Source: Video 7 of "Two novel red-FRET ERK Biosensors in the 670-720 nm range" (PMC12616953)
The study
The authors build red/far-red FRET reporters of ERK kinase activity (REKAR67 and REKAR76) from miRFP670nano3 (donor) and miRFP720 (acceptor), and test them in cultured human mammary epithelial MCF-10A cells, alone or beside the CFP/YFP ERK reporter EKAREN4.

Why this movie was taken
It belongs to the control set. Cells co-express EKAREN4 and REKAR76-T/A, in which the phosphoacceptor threonine of the ERK substrate is replaced by alanine. Only REKAR76-T/A is shown, as a pseudo-coloured ratio of the miRFP670nano3 and FRET720 channels (bar 0.4 dark red to 0.8 pale; for matching images in the paper, white is low FRET and red is high FRET). The reporter is targeted to nuclei. Single panel, widefield, 20x, one image every 6 min; printed clock 0.0 to 8.1 h. EGF (100 ng/mL) is added at 30 min; the MEK inhibitor PD-0325901 and EGFR inhibitor gefitinib (500 nM each, "PD/Gef") at 2.5 h. Scale bar unlabelled, probably 100 µm as in the paper's Figure 1.

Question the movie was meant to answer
How does the colour (FRET ratio) of the nuclei behave over time, before and after each addition, and does it differ between cells?

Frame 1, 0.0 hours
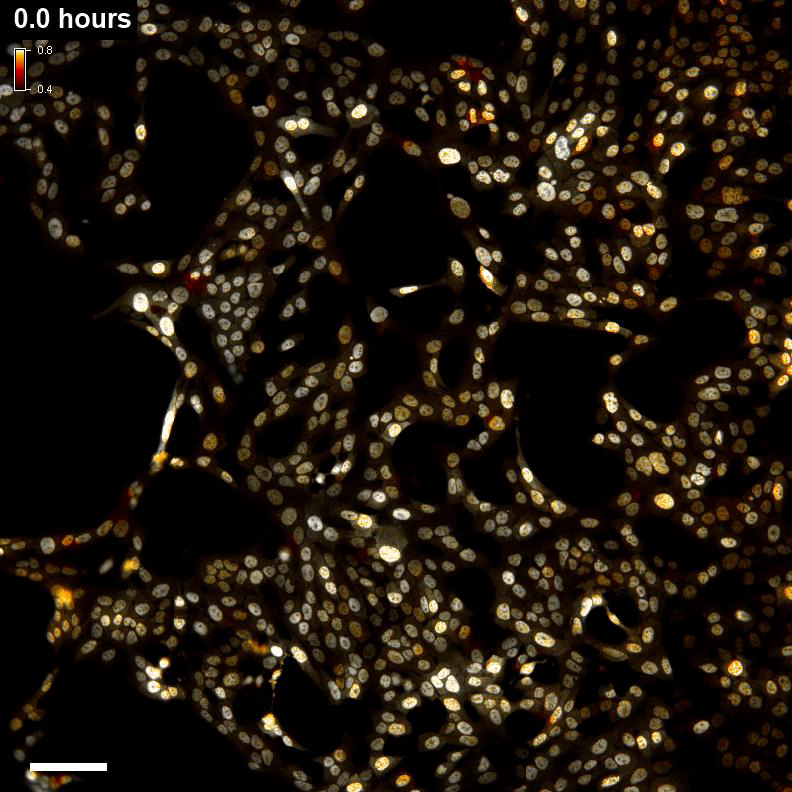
These MCF-10A mammary epithelial cells normally read EGF through EGFR, which drives Ras, Raf, MEK and then ERK; active ERK enters the nucleus and phosphorylates its targets. In a working REKAR, ERK phosphorylates a substrate threonine, a phospho-binding domain folds onto it, and miRFP670nano3 comes closer to miRFP720, so FRET rises and the donor/FRET ratio falls. Here alanine replaces that threonine, so the cells can switch ERK on with EGF, then off with PD/Gef, without the sensor being phosphorylated at that site. Any ratio change would therefore have to come from something else, such as other kinases, pH, cell shape or bleaching.

The cells are still unstimulated, growing as a patchy sheet with strands bridging open gaps. The reporter fills their nuclei, leaving small dark spots that are probably nucleoli, with only faint cytoplasmic signal. Most nuclei sit near the high-ratio, low-FRET end, but neighbours differ, and lower-ratio nuclei are scattered through the sheet and commoner toward its right side. ERK acting on the missing threonine cannot explain this spread; uneven expression or chromophore loading of the two miRFPs probably contributes, and uneven background could bias dim nuclei. Overall brightness also varies widely, probably reflecting reporter amount more than FRET.

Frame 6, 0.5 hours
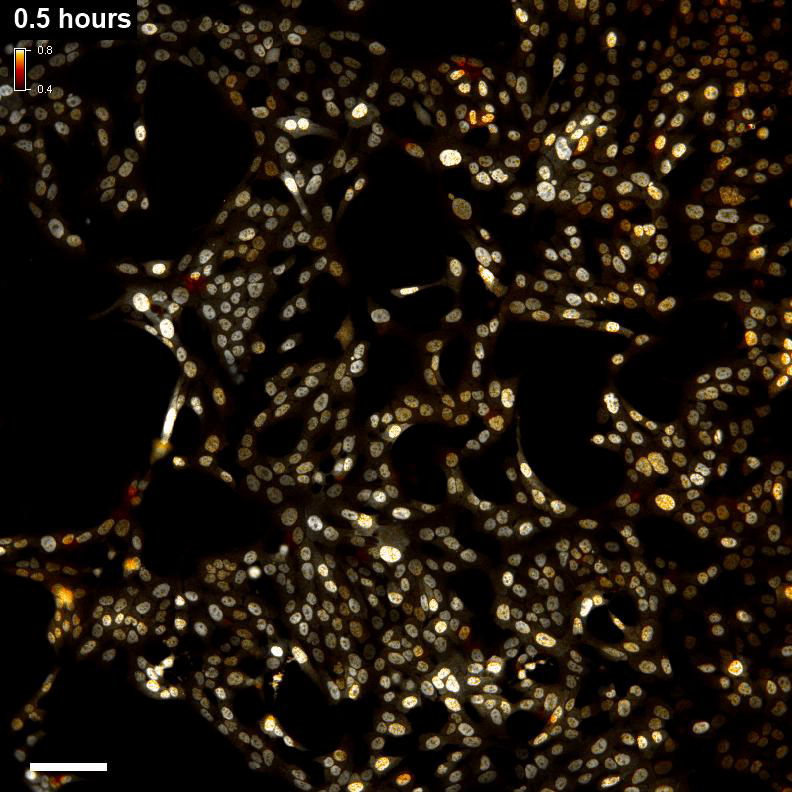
The unstimulated cells hold a steady reporter ratio through the 30 min baseline: pale nuclei stay pale, lower-ratio ones stay lower, and I see no wave or pulse passing between neighbours. Each nucleus keeping its own value supports a stable offset, such as expression, chromophore maturation or background, over fluctuating kinase activity. EGF is only now arriving, so this frame is effectively the last baseline point.

The sheet itself is still active. In a cell at the lower rim of the left-central gap, the reporter loses its sharp nuclear outline and blurs outward within about 6 min, then the cell becomes a compact bright ball. By 0.5 h, another cell in the central strand has reporter spread through its angular body. Both probably reflect nuclear envelope breakdown at mitotic entry, which would release a nuclear reporter into the cytoplasm; without visible daughters, death of the rounded cell remains possible. Neither cell shows a clear drop in ratio as the reporter redistributes.

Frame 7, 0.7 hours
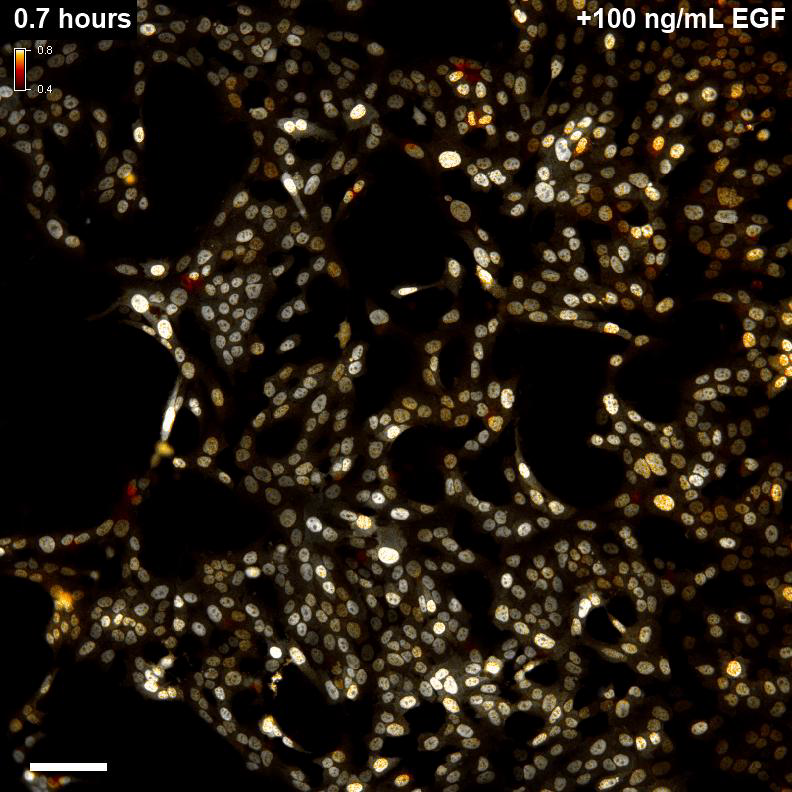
EGF has reached the cells, and ERK is on: in the companion EKAREN4 movie of this same field, 96% of nuclei drop by more than 0.05 in ratio at this time point. The T/A reporter does not follow. Instead, about three quarters of its nuclei turn very slightly paler than baseline, by a median near 0.002 ratio units. The step is shared and larger than the baseline flicker, but it is opposite to a FRET gain and tiny beside the fall of about 0.06 that intact REKAR76 shows in its own EGF movie. A disturbance from the addition itself, such as a change in medium background, temperature or pH, is the likeliest cause. Pale and lower-ratio nuclei keep their offsets, as expected once the phosphoacceptor threonine is lost.

A round low-ratio body appears in this frame against a nucleus beside the upper-left gap, with no change in that nucleus. It is probably a dead cell or debris carried in with the added medium.

The rounded cell at the lower rim of the left-central gap has widened into an oval, possibly elongating for division, though two daughters are not yet resolved. The cell in the central strand has narrowed, with reporter still spread through its body, so mitotic rounding remains plausible but unproven.

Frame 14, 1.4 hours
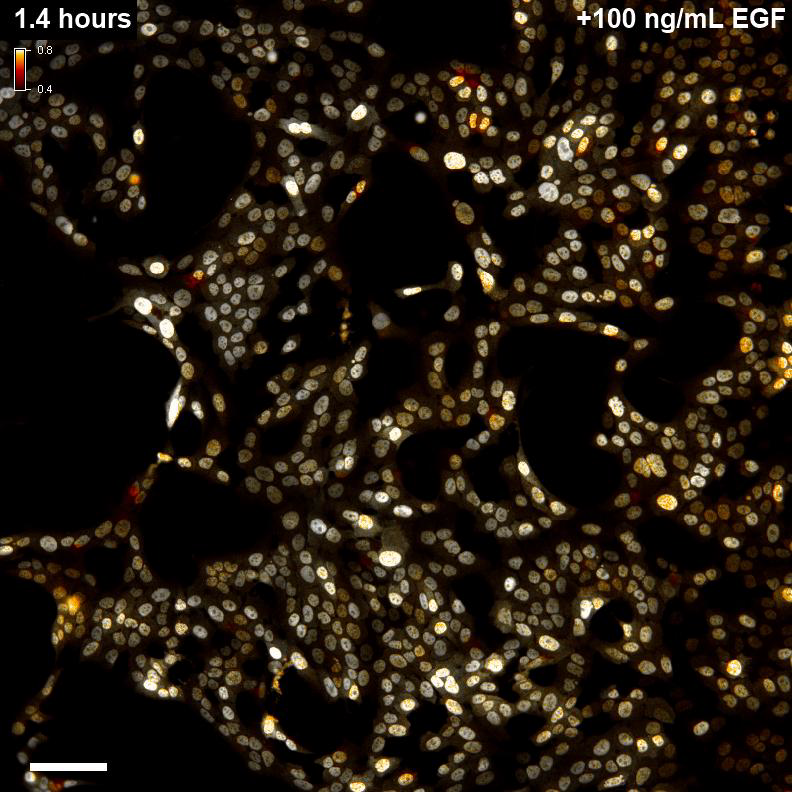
Nearly an hour into EGF, the cells show no fall in T/A reporter ratio: the slight paling that came with EGF has about halved, and lower-ratio neighbours keep their offset. ERK itself is still on, though declining from its early peak: in the companion EKAREN4 movie, 94% of the nuclei remain clearly below baseline at this time. Neither this ERK signalling nor slower EGF effects on other kinases or pH appear to move the mutant sensor much.

The cell at the lower rim of the left-central gap divides. Its oval body splits into two compact pieces by 0.8 h, about 40 min after its reporter left the nucleus, and the pieces dim and spread by 1.2-1.4 h. This fits cytokinesis followed by daughters flattening, and rules against death of the rounded cell.

The cell in the central strand contracts into a compact body by 1.1 h, separates into two pieces by 1.2 h, and then lies as a short row of uneven bodies along the strand. Division with a blebbing daughter fits this sequence; apoptotic fragmentation is not excluded.

An angular cell near the top centre has rounded into a smooth ball by 1.0 h, and a nucleus beside the dividing strand cell has just lost its sharp outline. Both are probably in or entering mitosis.

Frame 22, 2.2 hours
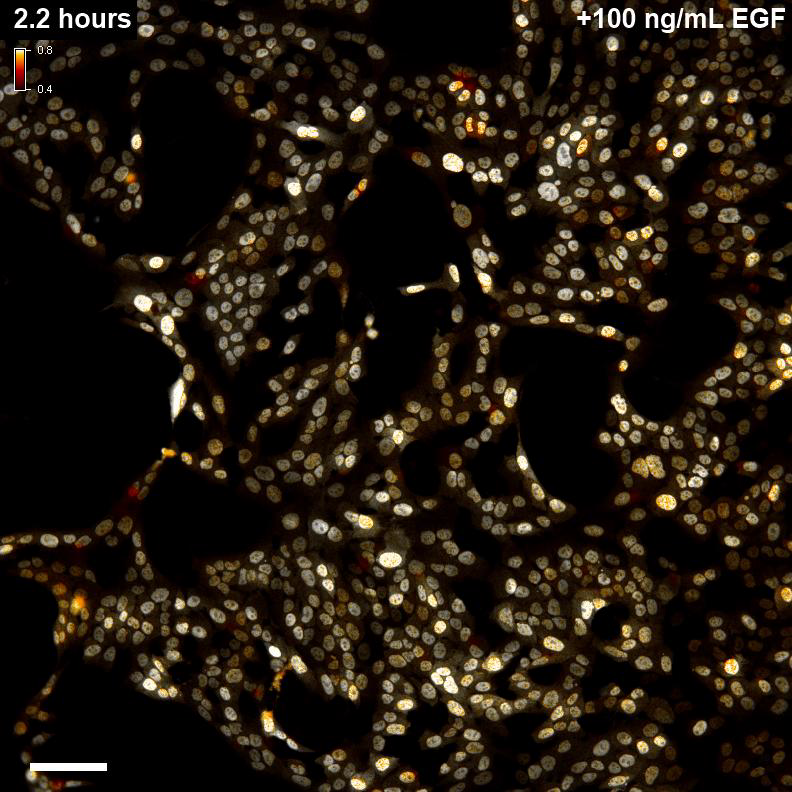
The second cell in the central strand now appears to divide. Its reporter floods an angular, process-bearing body by 1.5 h, as expected when the nuclear envelope breaks down. The body pulls into a compact ball by 1.7-1.8 h, then separates into two adjacent pieces by 2.1 h. Roughly 30-40 min from reporter release to splitting fits mitosis, probably metaphase rounding then cytokinesis, though the daughters have yet to flatten. The rounded cell keeps a pale ratio, so mitotic kinases cause no obvious FRET gain in the mutant.

Its neighbour's row of pieces has resolved into two elongated bodies at opposite ends of the strand, as expected of daughters spreading apart after division. The ball near the top centre splits at 1.7 h, and its two pieces then elongate and dim, so this cell too has divided, more than an hour after its reporter had spread through the cell.

Under continued EGF, the sheet shows no coordinated ratio fall. Nuclei in the upper right become slightly paler, by about 0.004 ratio units, while the rest barely move; this is the direction of lower FRET and is confined to one region, so uneven background or illumination is a likelier cause than ERK.

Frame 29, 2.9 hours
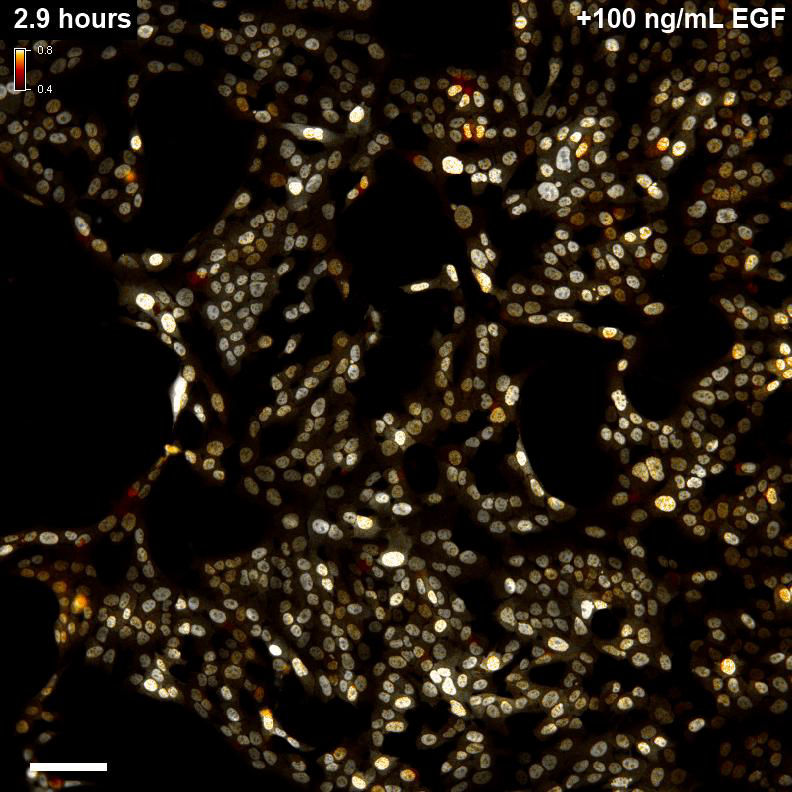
The cells are still under EGF alone. The PD/Gef label has not appeared although the planned 2.5 h addition has passed, and in the companion EKAREN4 movie the nuclei keep their EGF-lowered ratio through 2.9 h, so ERK has not yet been shut off. Against this background the T/A reporter is flat: pale nuclei stay pale, lower-ratio nuclei keep their offset, and the sheet median differs from baseline by only about 0.001. More than two hours of ERK activity has therefore not raised FRET in the mutant.

The dividing pair in the central strand loses its compact, rounded form by about 2.5 h. Its dimmer reporter now lies in thin, uneven bodies along the strand, probably daughters re-spreading and thinning after cytokinesis, though clean daughter nuclei are not resolved and damage remains possible. The daughters of the cell near the top centre have become small, smooth nuclei beside their neighbours, so that division finished normally under EGF.

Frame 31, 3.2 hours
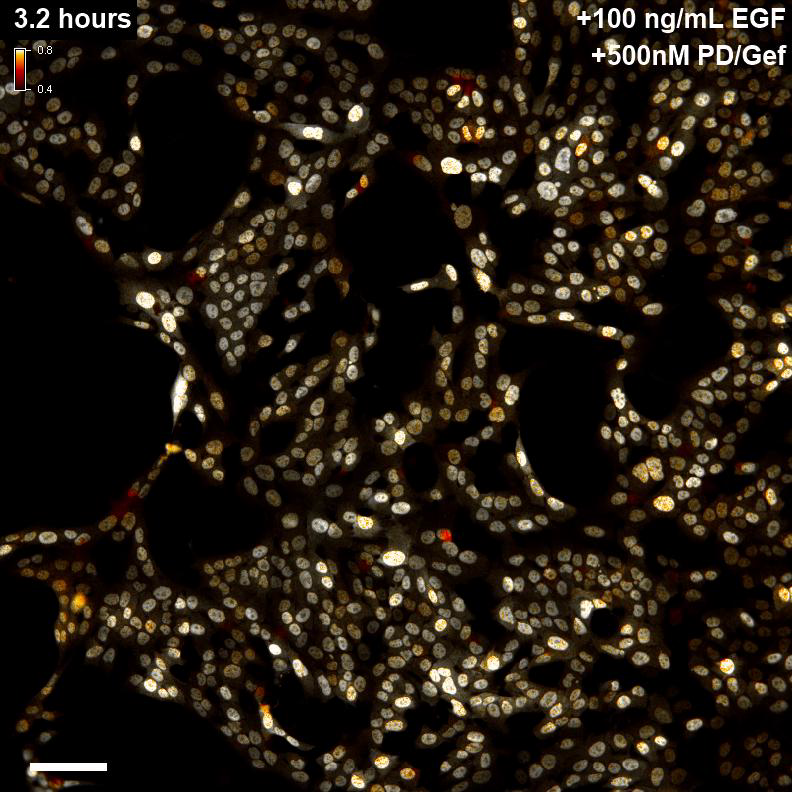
The cells have now received the MEK and EGFR inhibitors: the PD/Gef label first appears at 3.1 h, and in the companion EKAREN4 movie the nuclei lose half of their remaining EGF response at 3.1 h and nearly all of it by 3.2 h. ERK is thus being shut off within minutes, as phosphatases reset an intact sensor. The T/A nuclei also turn slightly paler at 3.1 h, 81% of them above their own baseline, by a median of about 0.002 ratio units. This is the direction expected for ERK loss, but the nuclei made a similar step in the same direction when EGF switched ERK on. A shift that follows both additions regardless of what ERK does points to the addition itself, such as a change in medium background, temperature or pH.

One strongly low-ratio body appears abruptly among unchanged nuclei in the lower centre and persists at 3.2 h, while the low-ratio body beside the upper-left gap, which had arrived with EGF, disappears. ERK shutdown would not raise FRET in one cell alone. Fluid added with the inhibitors more likely moved loosely attached dead cells or autofluorescent debris.

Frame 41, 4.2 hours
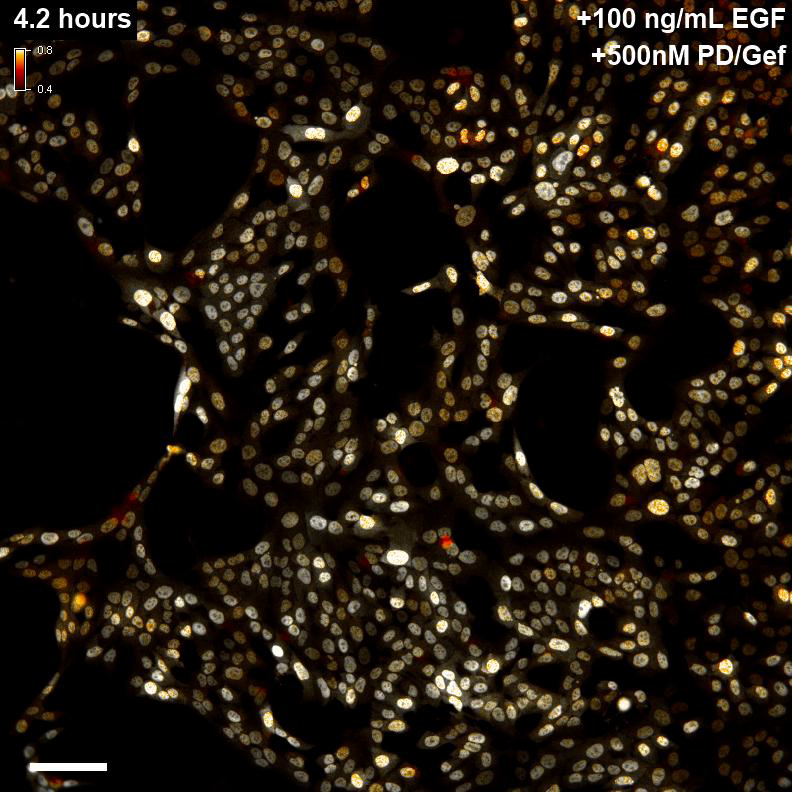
With EGFR and MEK blocked for about an hour, the cells show no lasting rise in T/A ratio. The slight shared paling at the inhibitor addition fades over about half an hour, and the sheet median is back at its pre-EGF value by 4.2 h. Many nuclei in the upper right shift slightly toward lower ratio by about 3.9-4.2 h, while the paler central nuclei barely change. This is opposite to dephosphorylation and confined to one region, so uneven background or illumination is more likely than a kinase response; a local pH effect is not excluded.

Two cells probably enter mitosis despite the inhibitors. In the right-hand sheet, one of a pair of bright touching nuclei blurs at 3.4 h, its cell becomes a blunt, reporter-filled block by 3.5-3.6 h and a smooth ball by 3.8 h. At the lower right, a bright nucleus gives way to an angular body by 3.9 h, then a ball by 4.1-4.2 h. Both fit envelope breakdown and rounding. Cells already in late G2 generally need little further ERK signalling to enter mitosis. Both stay pale; division is not yet visible.

The strongly low-ratio body in the lower centre remains lodged between unchanged nuclei, fitting an attached dead cell or debris.

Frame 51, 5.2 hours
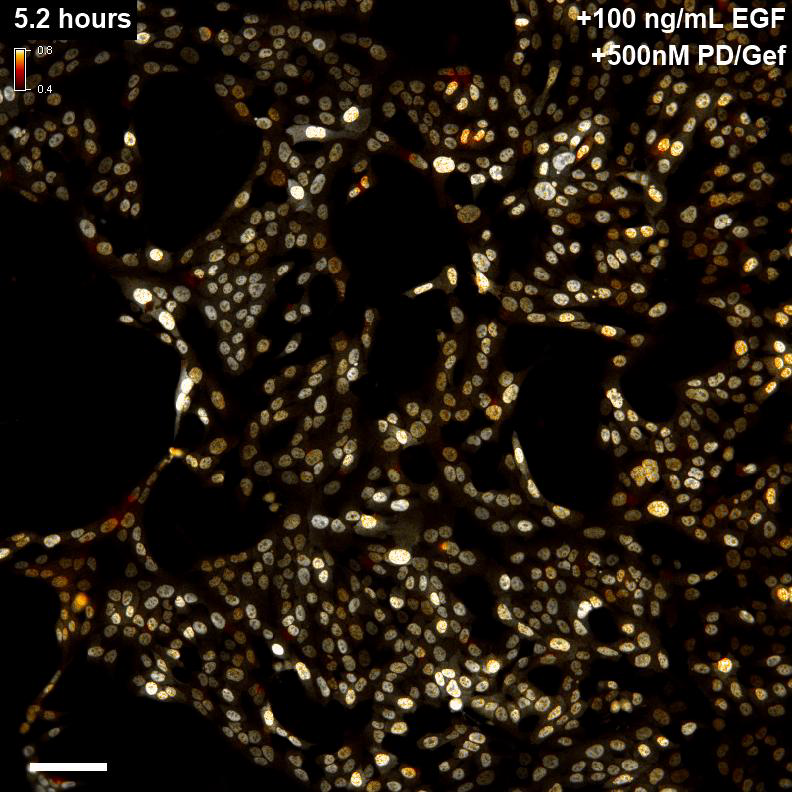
With MEK and EGFR blocked for about two hours, the cells still show no sheet-wide rise in T/A ratio. Pale central nuclei hold steady, and the slight low-ratio shift in the upper right partly eases by 5.2 h, favouring background or illumination variation over a kinase response.

Mitosis is frequent under the inhibitors. The rounded cell in the right-hand sheet splits at 4.3 h and the lower-right ball at 4.7 h; their daughters then dim. Beside the bright row of nuclei in the upper right, another cell's reporter loses its nuclear outline at 4.3 h, fills a ball by 4.7-4.9 h and splits at 5.0 h, fitting envelope breakdown through cytokinesis in about 40 min. A cell in the lower-central sheet runs the same course and is dividing by about 5.0 h, and two more, at the right and in the lower centre, release their reporter by 4.5-4.6 h and round up. These cells were presumably committed before the block. They show no FRET gain in the mutant, whereas in the companion EKAREN4 movie mitotic cells drop in ratio although ERK is off. In zebrafish embryos a related ERK sensor signals at M-phase entry under MEK inhibition, probably through CDK1 (PMC6337290).

The strongly low-ratio lower-centre body shrinks and largely fades from about 4.7 h, consistent with a dead cell or debris detaching.

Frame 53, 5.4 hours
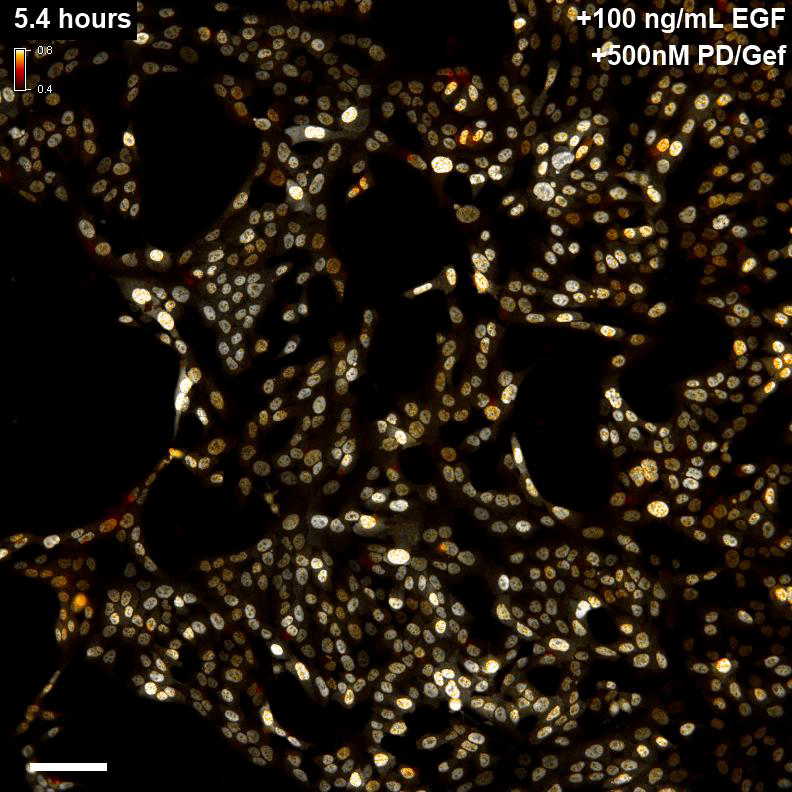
The cells hold a steady T/A reporter ratio more than two hours into the MEK and EGFR block. Pale central nuclei stay pale, lower-ratio nuclei keep their offset, and the upper-right nuclei yellow slightly at 5.3 h but are back by 5.4 h, a flicker no larger than at baseline. ERK should have been off long enough for phosphatases to reset an intact sensor, and the companion EKAREN4 movie shows these cells back at their unstimulated ratio, so the flat T/A ratio is what a sensor without its phosphoacceptor threonine predicts.

The large, lobed nuclei in the right-hand sheet resolve as pairs pressed together, with a dark seam between them, so binucleate cells after a failed division, or two close neighbours, fit better than one giant nucleus. They keep their moderately lower ratio while some neighbours stay paler, again pointing to a stable offset in each cell.

At the right, a rounded cell separates into two bodies by 5.3-5.4 h, so cytokinesis still completes under the inhibitors. A ball in the lower centre has yet to divide.

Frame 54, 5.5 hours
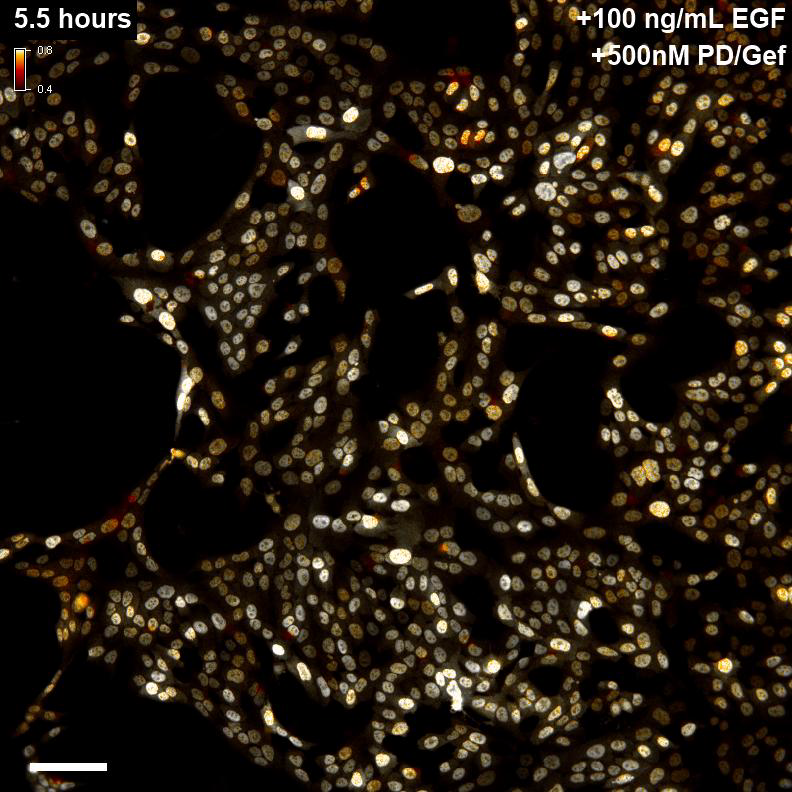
The cells keep a flat T/A reporter ratio some two and a half hours into the MEK and EGFR block. Between 5.4 and 5.5 h the sheet median does not move beyond its usual frame-to-frame flicker, and the persistently low-ratio nuclei in the upper right keep their offset beside pale neighbours. Small shifts that come and go within 6 min across many cells look more like illumination, focus or background variation than a kinase being switched on and off.

One cell in the lower-centre sheet does change. Its reporter had left the nucleus about an hour earlier and the cell had stood as a smooth ball just below a cluster of bright nuclei, tethered by a thin fibre. The ball now gives way to a larger, uneven, elongated body with a ragged, blebbing edge. Release of the reporter, rounding and then sudden elongation fit anaphase and cytokinesis, when blebbing is common in other cells. Separate daughters are not resolved, so death of a mitotic cell remains possible. The body stays pale, so whichever process is under way produces no obvious FRET gain in the mutant.

